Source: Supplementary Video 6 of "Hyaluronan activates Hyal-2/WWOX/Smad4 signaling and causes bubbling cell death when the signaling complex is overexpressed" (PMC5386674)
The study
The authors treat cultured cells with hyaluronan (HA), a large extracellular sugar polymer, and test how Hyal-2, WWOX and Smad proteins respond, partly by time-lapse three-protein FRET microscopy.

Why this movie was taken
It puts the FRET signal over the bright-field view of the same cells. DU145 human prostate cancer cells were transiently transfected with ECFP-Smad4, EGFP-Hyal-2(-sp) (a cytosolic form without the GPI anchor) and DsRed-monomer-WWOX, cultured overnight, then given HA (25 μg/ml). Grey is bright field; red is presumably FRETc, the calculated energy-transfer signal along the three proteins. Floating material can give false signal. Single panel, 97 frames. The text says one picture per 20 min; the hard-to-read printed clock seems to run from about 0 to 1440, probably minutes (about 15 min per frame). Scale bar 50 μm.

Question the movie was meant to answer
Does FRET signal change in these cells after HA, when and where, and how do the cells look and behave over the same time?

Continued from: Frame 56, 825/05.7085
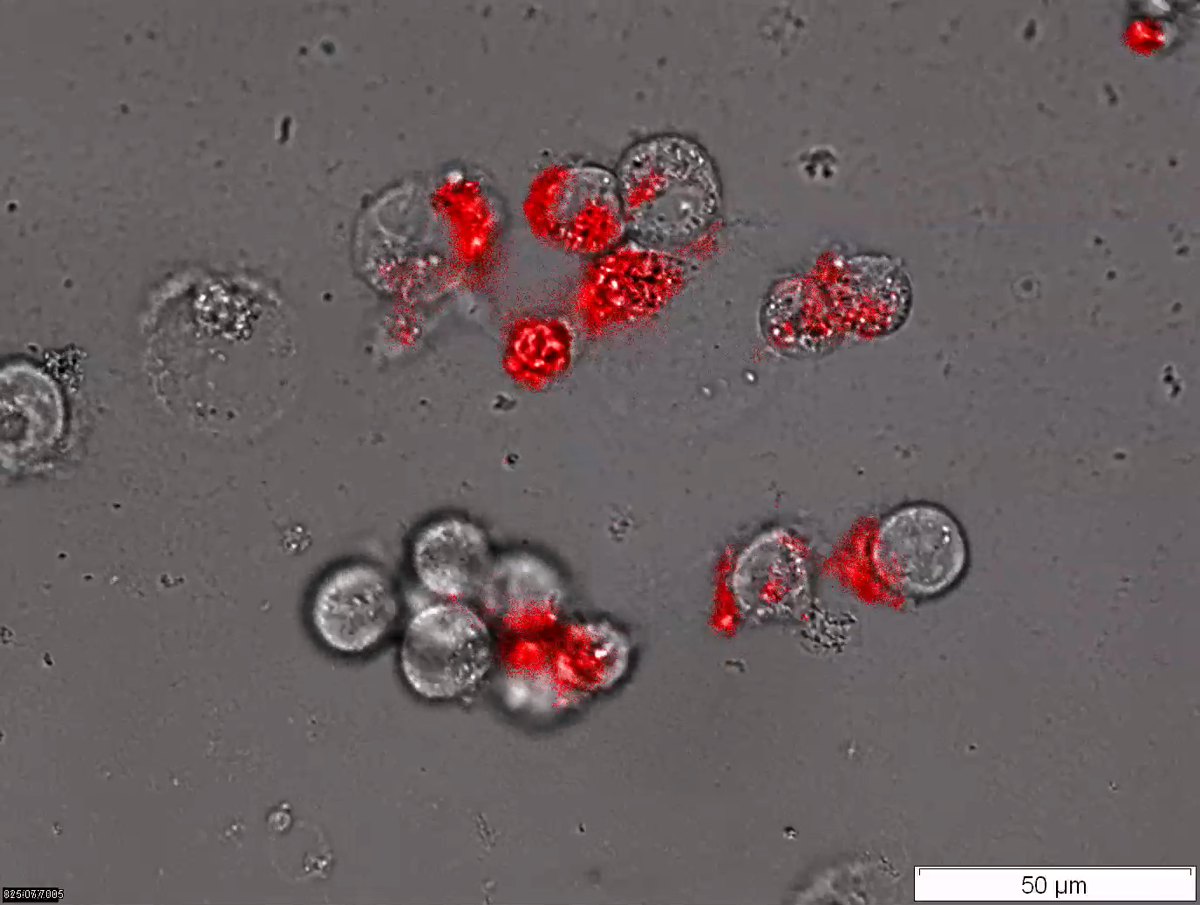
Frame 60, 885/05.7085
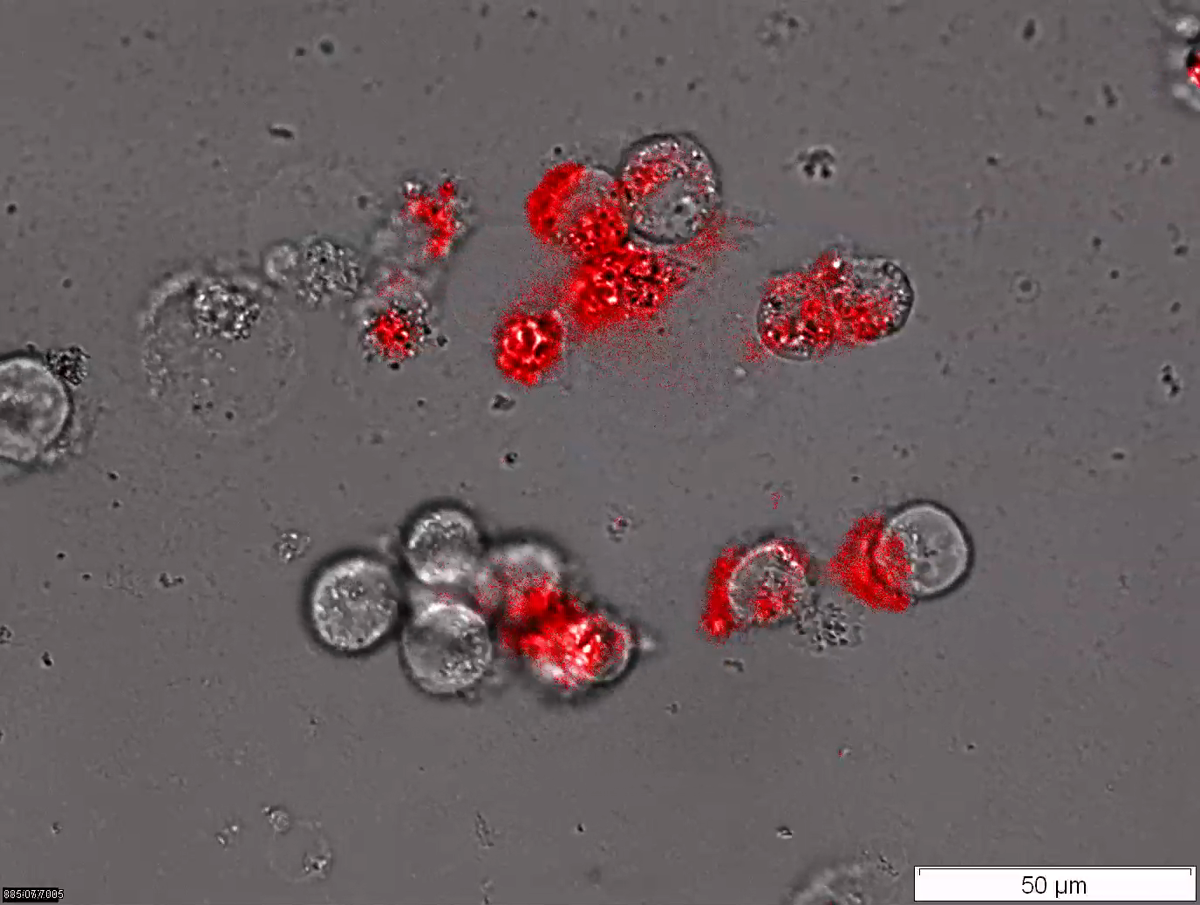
The doublet has broken up, probably by membrane rupture. Its dark lobe, still outlined at 840 minutes, collapses by 855 into a granular body about 12 µm across with a small bubble attached, while the film below disappears. Because this remnant has its own granular contents and no FRETc, the lobe was probably a separate, low-expressing cell that had been overlapped, rather than a fluid-filled bleb. The Smad4–Hyal-2–WWOX crescent shrinks to a ragged fragment, and the faint patch beneath becomes a compact, FRETc-filled granule cluster. Signal retained after lysis suggests bound or aggregated protein, or false FRET from dying material, rather than active signalling.

Elsewhere FRETc spreads modestly in the arched pair, far-end pair, chain and right-hand lower cell. A speckled haze also widens around the ballooned body, possibly from leaked protein, but floating debris gains specks too, strengthening the threshold explanation. The smooth right-hand cell stays mostly dark as FRETc-positive material overlaps its edge, and the lower group remains intact and largely dark.

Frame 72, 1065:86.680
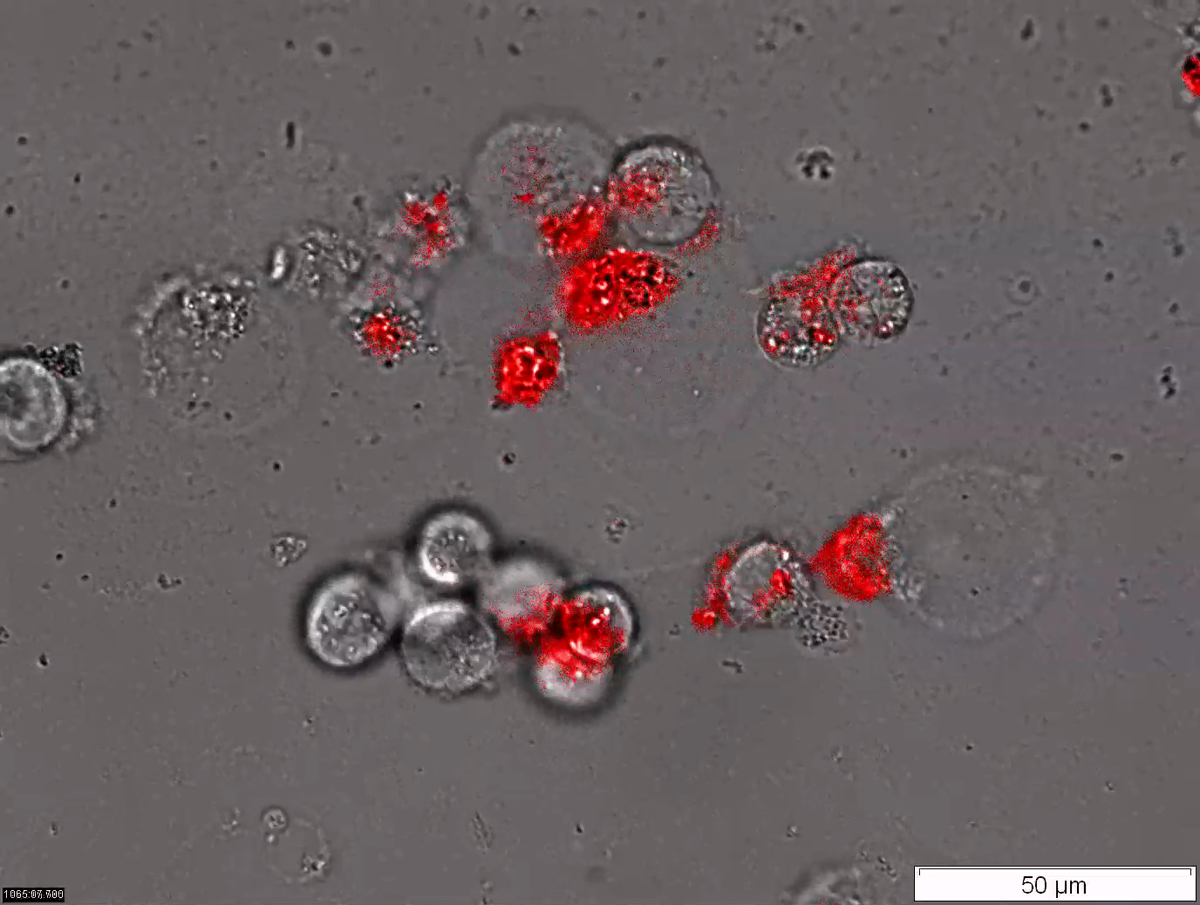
Ballooning death claims two more cells, one with almost no Smad4–Hyal-2–WWOX FRETc in its smooth body and one rich in it. The smooth right-hand cell is still intact at about 975 minutes, then swells within 30 minutes into a faint disc, about 30 µm across by 1065. The arched pair's crescent-bearing cell begins clearing at about 975 and reaches about 27 µm; its FRETc shrinks to a compact mass at one edge plus sparse specks. Water entry through a failing membrane probably drives both.

Granular material now joins the right-hand disc to its FRETc-positive mass, so what I called captured debris may be that cell's own condensed body.

The haze around the old ballooned body vanishes in the last step as signal thins in the far-end pair and right-hand lower cell. This favours threshold over leaked protein. Condensed bodies stay bright, consistent with bound or aggregated protein, or false FRET. The dark lower group remains round and intact, so death is not universal.

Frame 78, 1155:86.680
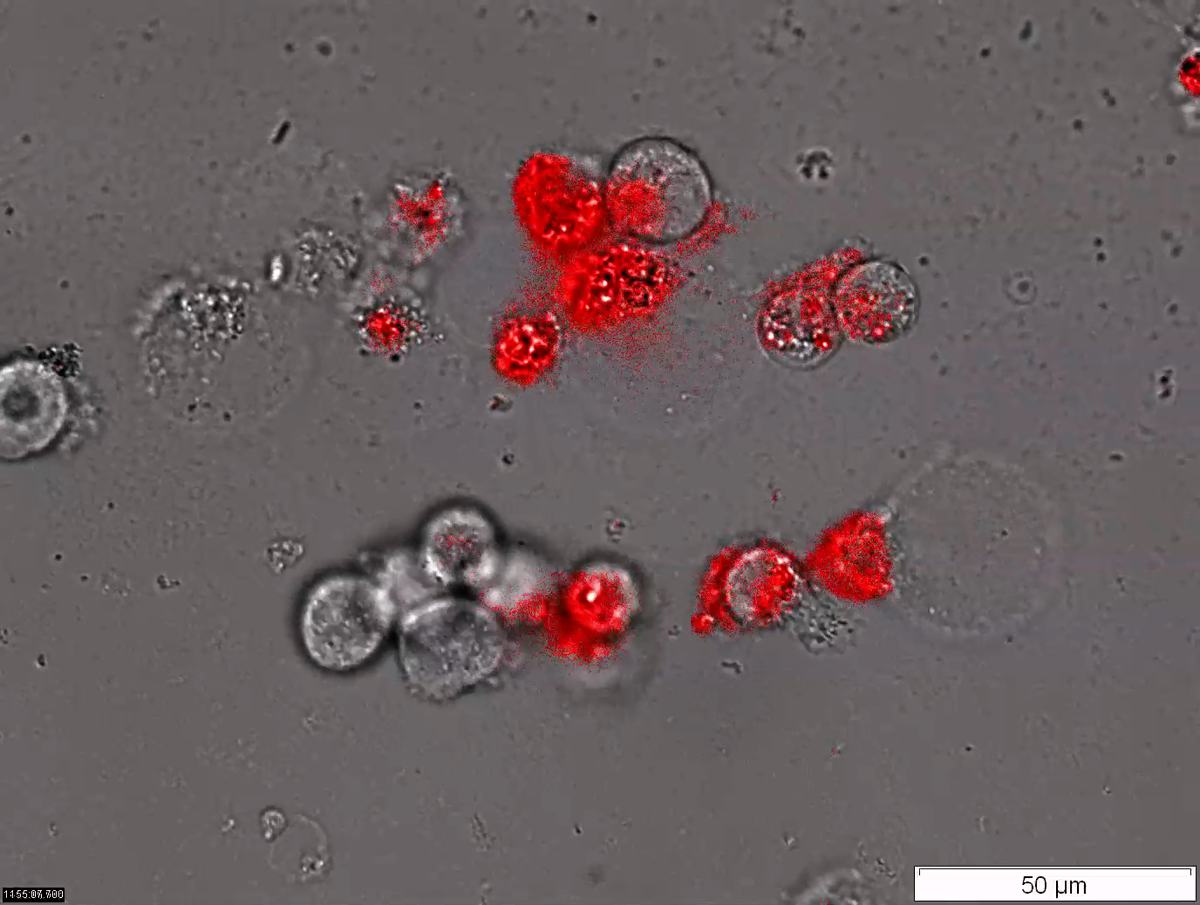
The ballooned cell of the arched pair has collapsed and condensed. Its clear, roughly 25 µm disc is still present at 1080 minutes, has shrunk and faded by about 1095, and is gone by 1110–1125. Smad4–Hyal-2–WWOX FRETc reappears at the far edge at about 1110, opposite the compact mass, and by 1125–1140 the two merge to fill a body about 17 µm across. The membrane probably burst or deflated, crowding the remaining protein; crowding can raise FRET without new signalling. A second condensing cell moving in beneath the disc is less likely, but not excluded.

Its partner stays round but looks smoother and clearer, with signal held to the side facing the condensed body, perhaps early swelling.

FRETc also recovers in the far-end pair and right-hand lower cell after a shared low at about 1080, while haze returns around the old ballooned body and a floating speck appears. The companion FRETc-only movie shows no such dip, so a display threshold probably explains much of this shared change. The collapsed cell ends brighter than before the dip, so its own rise is partly real. One previously dark lower-group cell gains faint specks, too weak to call assembly, while another broadens slightly. A chain cell below the brightest one blurs and fades, through lost focus or death.

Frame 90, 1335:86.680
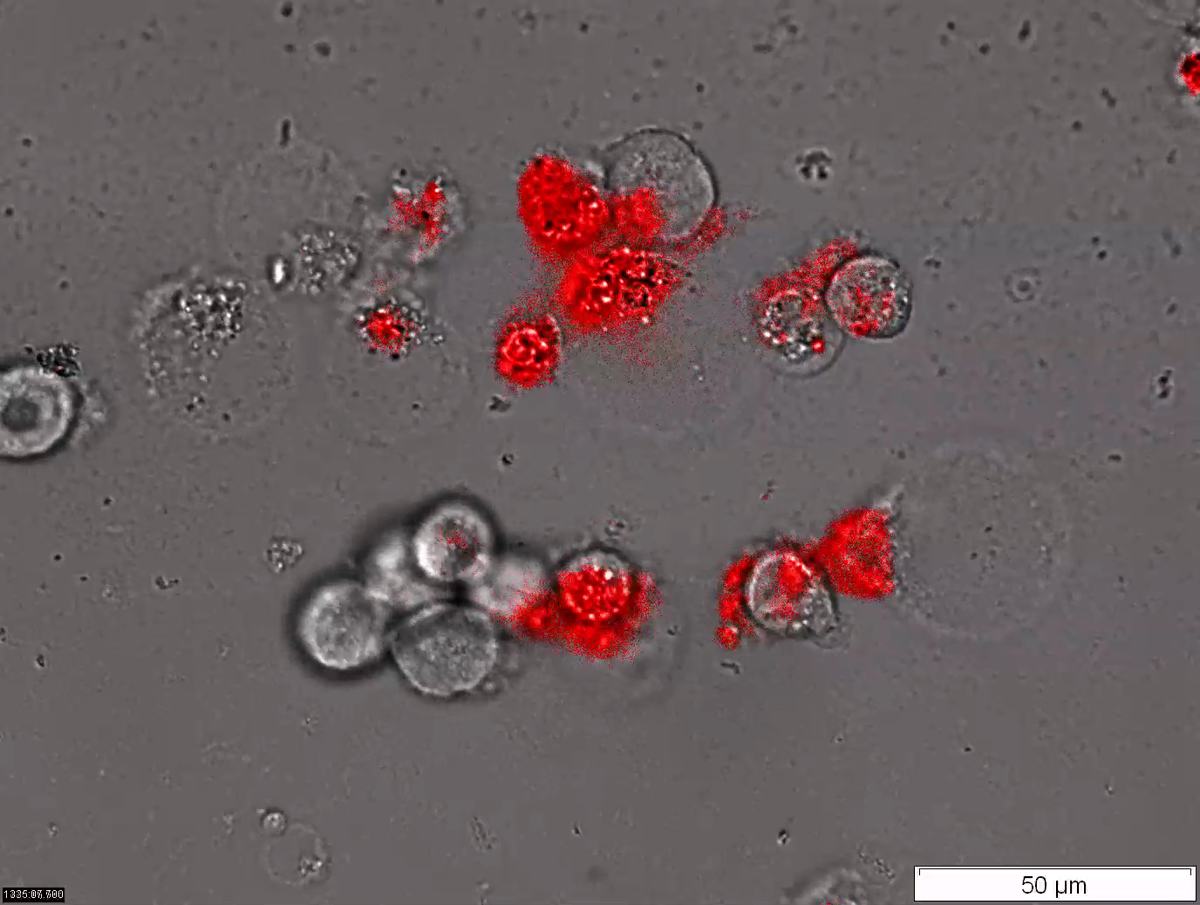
Ballooning continues in cells that were still intact, while those already condensed barely change. The arched pair's remaining cell loses its granules and sharp rim from about 1260 minutes and grows slightly, to about 20 µm, supporting my guess of early swelling; its Smad4–Hyal-2–WWOX FRETc tightens into a mass at one edge. In the far-end pair, one cell's granules draw to one side of a clear margin as its FRETc shrinks to specks, probably the same process starting.

The chain's bright cell sharpens between about 1290 and 1320 minutes into a granular body filled with FRETc. It may have settled into focus or begun condensing, so this is not clear new assembly. The right-hand lower cell's bleb cluster merges into a smoother lobe with no FRETc.

The condensed bodies hold steady signal for three hours, which suits trapped or aggregated protein, or false FRET, better than dynamic signalling. The lower group stays round and largely dark; its faint specks persist without growing.

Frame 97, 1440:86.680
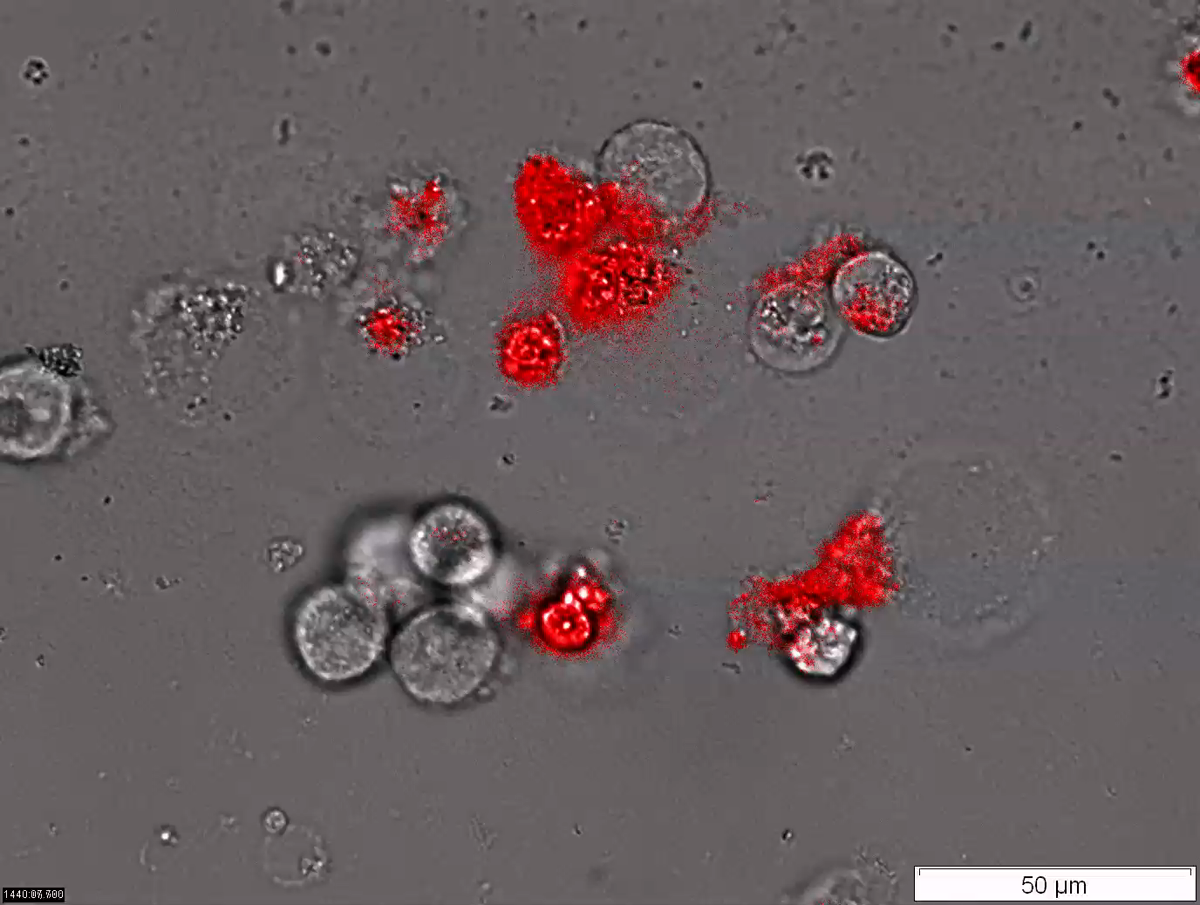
Two FRETc-positive cells now die by shrinking and blebbing, which looks more like apoptosis than ballooning. The chain's bright cell is still round at 1350 minutes, then collapses within 15 minutes into a lobed, refractile body. By 1440 it is a dense sphere about 10 µm across with smaller fragments, all holding Smad4–Hyal-2–WWOX FRETc, so its earlier sharpening probably preceded death. The right-hand lower cell is round until about 1380 minutes, becomes ragged and blebbing by 1410, then compacts as its interior FRETc breaks into patches. Caspase-driven cortical contraction could explain both, but no death marker is shown.

One far-end cell clears and swells slightly, continuing toward ballooning. Older condensed bodies keep their signal, and the lower group stays round.

Over 24 hours, strong FRETc often ends in dying or condensed bodies, yet dark cells also ballooned. Without an untreated control here, neither the signal nor the deaths can be firmly credited to hyaluronan.

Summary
In this relay, ECFP-Smad4, cytosolic EGFP-Hyal-2 and DsRed-WWOX give FRETc when they lie within about 10 nm of each other. Hyaluronan probably acts on them through receptors or endogenous Hyal-2. The cells are already rounded and granular at 0 min. The first merged image shows no FRETc, but the companion FRETc-only movie of this field has faint signal in the same cells then. By 15 min several cells carry signal. It fluctuates, then by 150–450 min settles into patches that differ between cells, with opposite changes in touching cells. It rises in many cells from about 780 min and stays high.

From about 465 min cells begin to balloon: clear fluid-filled bubbles spread while granular bodies shrink. The lone cell without FRETc balloons at 645–675 min, the smooth right-hand cell near 1000 and an arched-pair cell by 1065, which then collapses into a condensed body. The doublet breaks up around 855. FRETc stays mostly in granular or condensed bodies and out of the watery parts. After 1350 min two FRETc-positive cells shrink and bleb instead. The lower group remains round and nearly dark at 1440, so neither signal nor death is universal.

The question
The movie answers partly. FRETc does change: patchy at 15 min, concentrated in cell interiors and contacts at 150–450, broader from about 780–825, and strongest in condensed bodies at 1440. The late rise is not just a threshold change, because the doublet and floating clump hold steady as it begins. No consistent nuclear accumulation can be shown without a nuclear marker. Over the same time many cells bleb, balloon, condense or break up.

The movie cannot show that hyaluronan causes either change, because it includes no untreated cells and no clear pre-treatment baseline. The paper's free-fluorophore and mutant-WWOX movies, all hyaluronan-treated, reach only about a tenth to a sixth of the companion movie's bright area, which supports some dependence on the fusion proteins. They show different fields and expression levels. Signal on floating particles, focus shifts, threshold dips such as that near 1080 min, and dying material weaken a reading of late FRETc as signalling.

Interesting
1. FRETc-positive granular bodies exclude signal from most adjoining blebs and bubbles (450–1065 min). The proteins may be bound or aggregated. Confidence is high for the exclusion, low for the cause. Photobleaching recovery and aggregate staining would test it.

2. Cells appear to die in two ways: ballooning, even without FRETc, and late shrinkage with blebbing (1350–1440). Reviews from this research group describe caspase-independent "bubbling cell death", with one bubble swelling from the nucleus, when this complex is overexpressed and hyaluronan added (PMC5138198, PMC5864757). The single bubble at 480 min fits, but its nuclear origin is not shown, and the lone cell ballooned without FRETc. In the few cells of the Smad4/WWOX/p53 movie, cells bleb for over 18 h and none balloons. Confidence is moderate for two forms, low for the pathways. A nuclear marker, propidium iodide, annexin V and caspase and necroptosis inhibitors, with and without hyaluronan, would separate them.

3. Condensed bodies keep bright FRETc for hours, while the nearly dark lower group stays intact. Crowding may raise FRET after death, or high expression may harm cells; the intact group could instead be untransfected. Confidence is moderate for the persistence and low for any protective difference. Measuring each fluorophore per cell, acceptor bleaching or lifetime imaging, and binding-deficient mutants would distinguish these.

